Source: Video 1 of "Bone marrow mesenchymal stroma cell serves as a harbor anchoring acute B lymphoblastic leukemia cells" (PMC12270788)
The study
The authors use intravital microscopy of the skull (calvarium) bone marrow in live mice, with in vivo flow cytometry, to study how acute B lymphoblastic leukemia cells (mouse L1210 line) and injected bone marrow mesenchymal stroma cells (MSCs) behave together in the animal.

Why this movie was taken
It is part of the direct observation of individual labelled cells in and around marrow vessels after injection. In the study's co-injection experiments the two cell types were injected separately, 20 min apart. Single view. By the colour code of the paper's other skull images, red is L1210 cells (DiD), blue is MSCs (DiI), and green is marrow vessels (FITC-dextran); red and blue on the same pixels display as magenta. No clock or scale bar is seen in the frames supplied; frame interval, total duration and time after injection are not given for this movie.

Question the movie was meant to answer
How do the labelled leukemia cells and MSCs behave relative to each other and to the vessel over time?

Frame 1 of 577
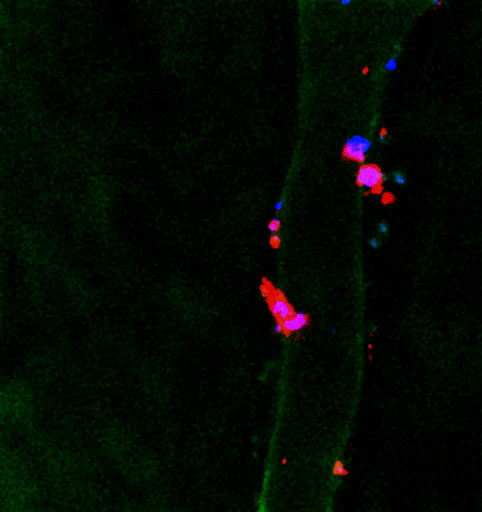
The system is a skull marrow vessel in a live mouse, where injected cells arrive in the blood and can pass on, stick to the endothelium or cross it. FITC-dextran outlines two roughly parallel walls of one wide vessel, with a weakly labelled lumen between them. L1210 leukemia cells carry DiD and MSCs carry DiI. In other work, marrow endothelium carries E-selectin that leukemic blasts can roll on before integrins arrest them [PMC6770432], and MSCs that leukemia cells adhere to protect them from chemotherapy [PMC5778754]. The movie asks whether the two cell types stay together at the wall, separate or move across it.

Already, most of the labelled material lies at or just outside the walls rather than in mid-lumen. On one wall, an elongated DiD-positive body straddles the endothelial line, with DiI overlapping it in two places, so it may be a leukemia cell in contact with MSC material and perhaps partway across. On the opposite wall, one body has DiI offset against DiD, as expected of two touching cells, while its neighbour has a DiI-positive centre inside a DiD rim. That overlap could mean stacking in depth, dye transfer or uptake; bright bodies nearby carry only one dye, so wholesale spectral bleed-through is unlikely. The smaller spots are probably fragments; those outside the vessel carrying both DiI and FITC signal may be perivascular phagocytes. A single frame cannot show whether anything is adherent or moving.

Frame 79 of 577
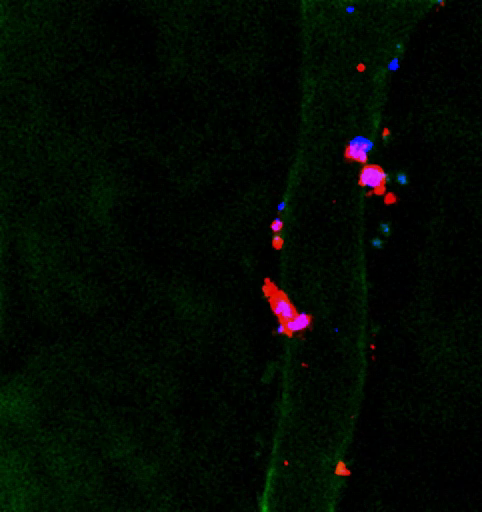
The larger leukemia-MSC assemblies are being held at the vessel wall: the elongated DiD-positive body and the paired bodies opposite keep their places on the endothelium and relative to each other once the slight shift of the whole field is discounted. Their DiI and DiD patterns change little, so this interval shows stable association, with no visible separation or progress across the wall. Firm adhesion, probably through integrins, would explain this, as would entrapment or cells already lodged outside the lumen.

Three small bodies within the vessel outline do move. A DiI-positive one shifts gradually further into view and then slips slightly back, while a DiD-positive one edges away from the nearby wall; the distance between them shrinks by about a fifth. A tiny DiD speck appears beside the base of the elongated body, moves away from it along the vessel and then pauses. It may be a shed fragment, but its origin is not seen. Freely flowing cells would normally be swept past, so these bodies may be crawling or weakly tethered to endothelium above or below the focal plane, although sluggish flow is possible. A faint DiI speck in the lumen opposite the elongated body flickers without moving.

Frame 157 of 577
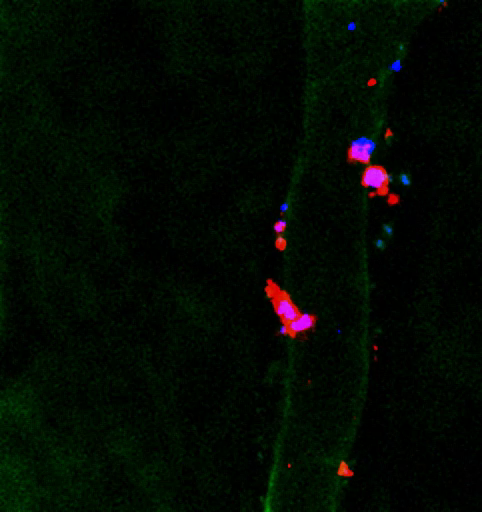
Small dye-bearing bodies are creeping along the vessel while the larger leukemia-MSC assemblies stay anchored. After correcting for the slight shift of the field, the DiI-positive body, the DiD-positive body and the tiny DiD speck near the elongated assembly all travel the same way along the vessel, over similar distances but in different rhythms. The DiD body advances early, pauses, then steps sideways toward the nearer wall; the DiI body hardly moves at first and covers most of its distance later; the speck creeps more evenly.

Unsynchronised stop-and-go movement argues against one slow stream of plasma and favours intermittent attachment or crawling, with flow perhaps biasing its direction. Because these bodies are much smaller than the large assemblies, they may be cell fragments carried by unlabelled host monocytes or neutrophils, which crawl on endothelium in other settings; no carrier is visible here.

The assemblies keep their wall positions, outlines and DiI-DiD arrangement, extending the evidence for stable association, with no crossing seen.

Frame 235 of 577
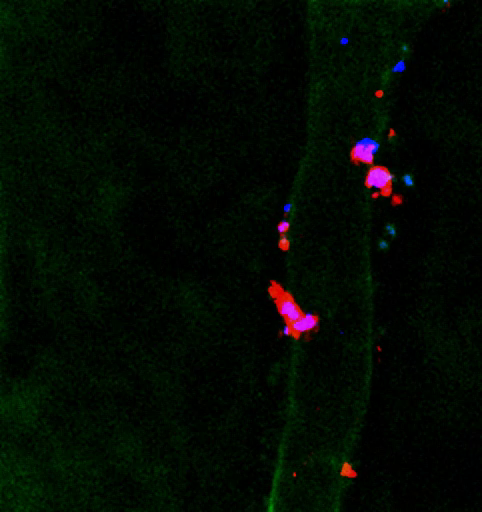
The small dye-bearing bodies keep creeping the same way along the vessel, but they now spread sideways, which favours crawling or repeated attachment over passive drift. With the field's shift removed, the DiI-positive body moves diagonally away from the wall bearing the paired bodies, fairly continuously after a slow start. The DiD-positive body makes most of its lengthwise progress early, then later steps toward that wall. In this narrowing stretch, streamlines should converge, so plasma alone does not easily explain their divergence. The speck that appeared near the elongated assembly travels farthest and grows fainter, perhaps by leaving focus, while another DiD speck farther along is held until near the end, then slips the same way, as if released. The shared direction still allows a bias from flow, and a host leukocyte carrier remains a guess.

The large leukemia-MSC assemblies stay fixed to their wall positions, without visible separation or crossing. In the upper of the paired bodies, however, the DiI-only cap has slowly shrunk, by about a quarter since the start, as its DiI-DiD overlap widens; contact spreading, rotation or a slow focus change could each do this.

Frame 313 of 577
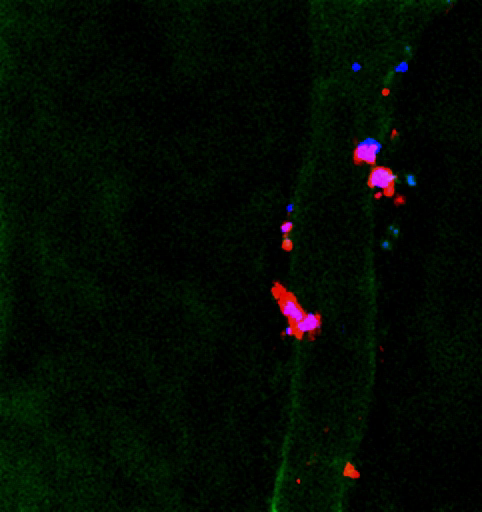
The DiI-positive body is catching up with the DiD-positive one: their separation falls by more than a third, because the first advances while the second makes no forward progress and edges onto the wall bearing the paired bodies, perhaps stepping slightly backward. The DiI body pauses, advances along the vessel, stalls, then advances again, veering back toward that wall, so its earlier sideways drift has not persisted. One moving while its neighbour is held suggests separate attachments or crawling, probably on endothelium or inside crawling host leukocytes, rather than one plasma stream. The approach needs no attraction, since the DiI body is simply continuing in the common direction.

What is probably the speck that had faded after travelling farthest brightens, keeps creeping the same way, then dims, which fits movement through the focal plane better than dye loss. Another tiny DiD speck shows briefly beside the small chain on the opposite wall, shifts into the lumen and is lost; its source is not seen.

The large leukemia-MSC assemblies remain fixed, with no separation or crossing. DiD lobes become clearer at the luminal base of the elongated body while a DiD-only body outside the opposite wall fades, so a slow focus change probably contributes.

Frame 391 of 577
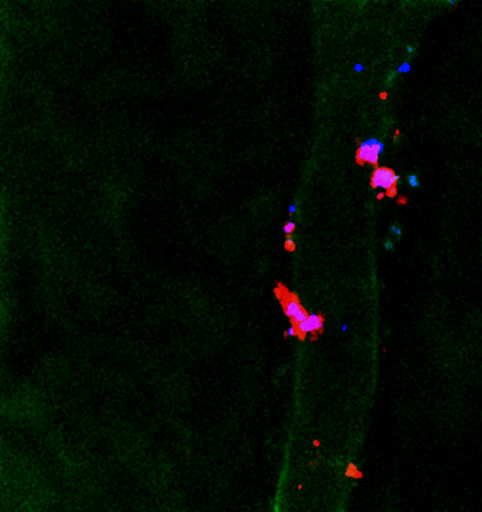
The small bodies keep behaving like separately attached or crawling objects, and one now reverses. The DiD-positive body that had edged onto the wall bearing the paired bodies leaves it, advancing a little and swinging into the lumen, then returns wallward and slightly back before moving inward again. Steady plasma flow should not carry it back, so a flexible tether or a probing crawling carrier is more likely, although pulsing or recirculating flow is possible. The mid-lumen DiI-positive body wavers with almost no net progress, so the gap between the two hardly changes.

Farther along, a DiD speck brightens as it moves diagonally in the usual direction, toward the wall holding the elongated assembly, while its neighbour makes one short step and then holds. The DiI-positive speck opposite that assembly, which has flickered faintly at the same place since the start, now brightens strongly but stays put, so it is coming into focus rather than being newly shed.

The large leukemia-MSC assemblies keep their positions, with little further change in DiI-DiD overlap and no separation or crossing.

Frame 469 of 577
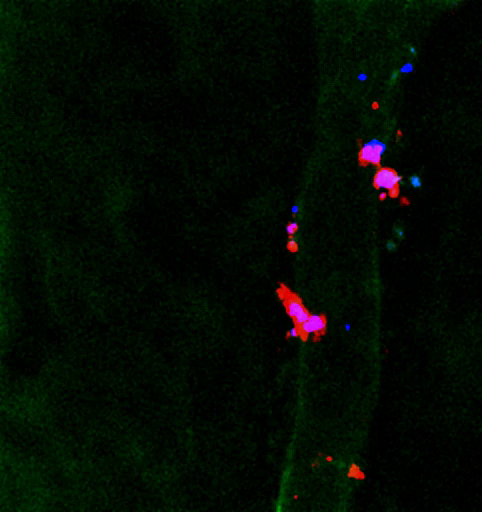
The small bodies are again creeping along the vessel in their usual direction, still in separate steps. Corrected for the field's shift, the DiI-positive body stalls, steps forward, rests, then steps again. The DiD-positive body swings farther from the wall bearing the paired bodies, swings partly back while advancing, pauses, then moves on. Its reversal in the last interval was therefore temporary, as expected of crawling or intermittent tethering with a downstream bias, probably from flow.

Farther along, one DiD speck advances, slows and dims beside a faint stationary DiD patch, then sharpens and shifts toward the DiD-positive body fixed on the nearby wall, opposite to its previous sideways course. Its neighbour heads toward the other wall, mostly late. Meanwhile, the DiI speck opposite the elongated assembly stays bright and put, suggesting it is attached to vessel floor or roof lying close to the imaged plane.

The large leukemia-MSC assemblies keep their places, with no visible separation or crossing. A small DiD-positive body beneath the lower of the paired bodies now gains DiI signal; uptake or membrane exchange could do this, but the DiD-only body outside the wall keeps fading, so focus drift may be responsible.

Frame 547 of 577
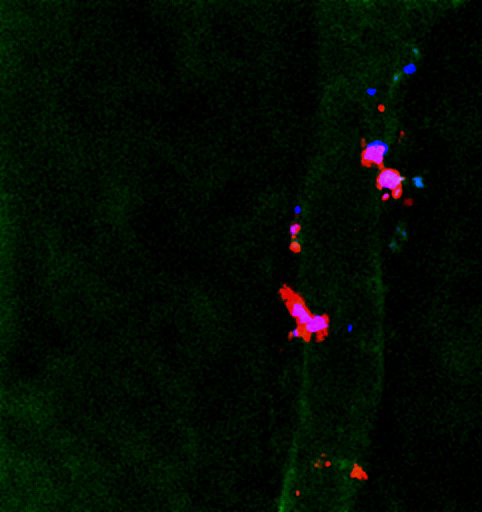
The small bodies still move independently, consistent with crawling or intermittent tethering, while the leukemia-MSC assemblies stay anchored. Relative to the assemblies, the DiI-positive body first holds, then advances while swinging away from the wall bearing the paired bodies, swings back toward it and finally takes its largest step. The DiD-positive body ahead moves forward slightly, slips back, rests, then edges forward and wallward late. The gap between them therefore narrows, but they do not touch, and nothing here shows attraction.

Farther along, one DiD speck holds, steps forward and rests again, undoing its recent shift toward the nearby fixed DiD body. Its neighbour backs up modestly against the usual direction and stays there. A second body reversing weakens steady plasma flow as the sole driver, although recoil on a tether or local recirculation could also cause it.

The DiI speck opposite the elongated assembly remains fixed. Both large assemblies keep their DiI-DiD arrangement, showing persistent association without visible separation or crossing.

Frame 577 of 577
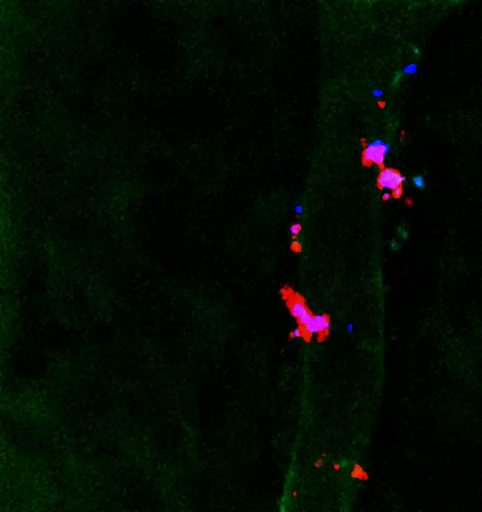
The small bodies again move by separate displacements, mostly late, while the leukemia-MSC assemblies stay held at the endothelium. The DiI-positive body shifts mainly sideways toward the wall bearing the paired bodies, and the DiD-positive body ahead slips back toward it. Their gap narrows to about one and a half body diameters, centre to centre, without contact, so attraction remains unshown. Farther along, one DiD speck moves toward the fixed DiD body while its neighbour drifts toward the opposite wall and dims, perhaps leaving focus. The similar late timing could reflect a brief flow change, but the different directions fit crawling or loose tethers better than one plasma stream.

The DiI speck opposite the elongated assembly stays put. Both assemblies end at nearly the same wall positions as at the start, showing persistent association without visible separation or completed crossing. Their dye pattern is not identical: the DiI-only cap on the upper paired body has lost about two fifths of its area to overlap with DiD, and the base of the elongated body shows clearer DiD lobes. Two-dye overlap still cannot distinguish contact from uptake or dye transfer, and the identity of the small moving bodies remains unresolved.

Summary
In a skull marrow vessel, injected L1210 leukemia cells (DiD) and MSCs (DiI) can be carried off by blood or retained at the endothelium. Here, two large double-labelled assemblies stay at opposite walls from frame 1 to 577, once field drift is removed. Firm adhesion, probably through integrins, could hold them; so could entrapment or a location already partly outside the lumen.

Smaller bodies, about a third as wide as the paired bodies, move slowly and mostly the same way along the vessel. A DiI-positive one travels a little more than a vessel width, much of it between frames 157 and 313; a DiD-positive one ahead of it travels about a third as far, reaching the wall by 313 and returning to the lumen by 469. The distance between them therefore falls from about one vessel width to about a sixth of that, mainly between frames 235 and 313 and after 469. Pauses and reversals favour crawling or loose tethering with a bias from flow. The movie holds each of about 75 distinct images for roughly eight frames, and gives no elapsed time.

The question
Partly answered. Large bodies carrying both labels remain together and held at the vessel wall throughout (frames 1, 157, 313, 469 and 577), with no visible separation or completed crossing. Their association already exists in frame 1, so the movie does not show how those cells met. Whether they are intact leukemia cells touching intact MSCs is unresolved: stacking in depth, uptake and dye transfer could all produce overlap, although single-dye neighbours argue against general bleed-through. The elongated body straddles the endothelial line, but one plane cannot establish that it is crossing.

The small DiI-positive body does approach the small DiD-positive one, without contact by frame 577. It mainly overtakes it: both advance the same way, and a DiD speck elsewhere in the vessel creeps even farther in that direction. In another movie of the same study, a DiI-positive body also travels along a vessel with no DiD-positive cell in view. Attraction is therefore not needed and not demonstrated. One vessel, without matched controls, cannot show what either cell type does to the other.

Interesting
1. Overlap grows in the upper paired body, whose DiI-only cap loses about two fifths of its area by frame 577, and a small DiD-positive body beneath its neighbour gains DiI from about frame 370. Membrane exchange or engulfment could do this; DiI is known to transfer between cells [PMC10353338]. Slow focus drift is at least as likely, because a DiD-only body outside the wall fades while a stationary DiI speck in the lumen brightens. I am confident of the change, not its cause. Z-stacks, single-dye controls and genetically encoded reporters in each cell type would test it.

2. Small dye-bearing bodies pause, diverge and reverse. They may be fragments inside crawling host monocytes or neutrophils: in mouse skull marrow, phagocytes take up and carry fragments of infused MSCs [PMC3625565], and patrolling monocytes crawl on endothelium using LFA-1 and Mac-1 [PMC8485030]. The movement is clear, but the carrier is a guess. Labelling Ly6C, Ly6G and CD31 while tracking red-cell flow, then blocking LFA-1 or Mac-1, would test this.

3. Outside the wall near the paired bodies, two spots with both DiI and FITC lose about half their DiI signal while FITC changes little (frames 1 to 577), but a third spot beside them gains both. Perivascular macrophages may hold both materials. The opposite trends argue against bleaching or steady DiI degradation as the sole cause and suggest focus change. Confidence is low. CD169 or F4/80 labelling, z-stacks and a dye-only injection control would help.

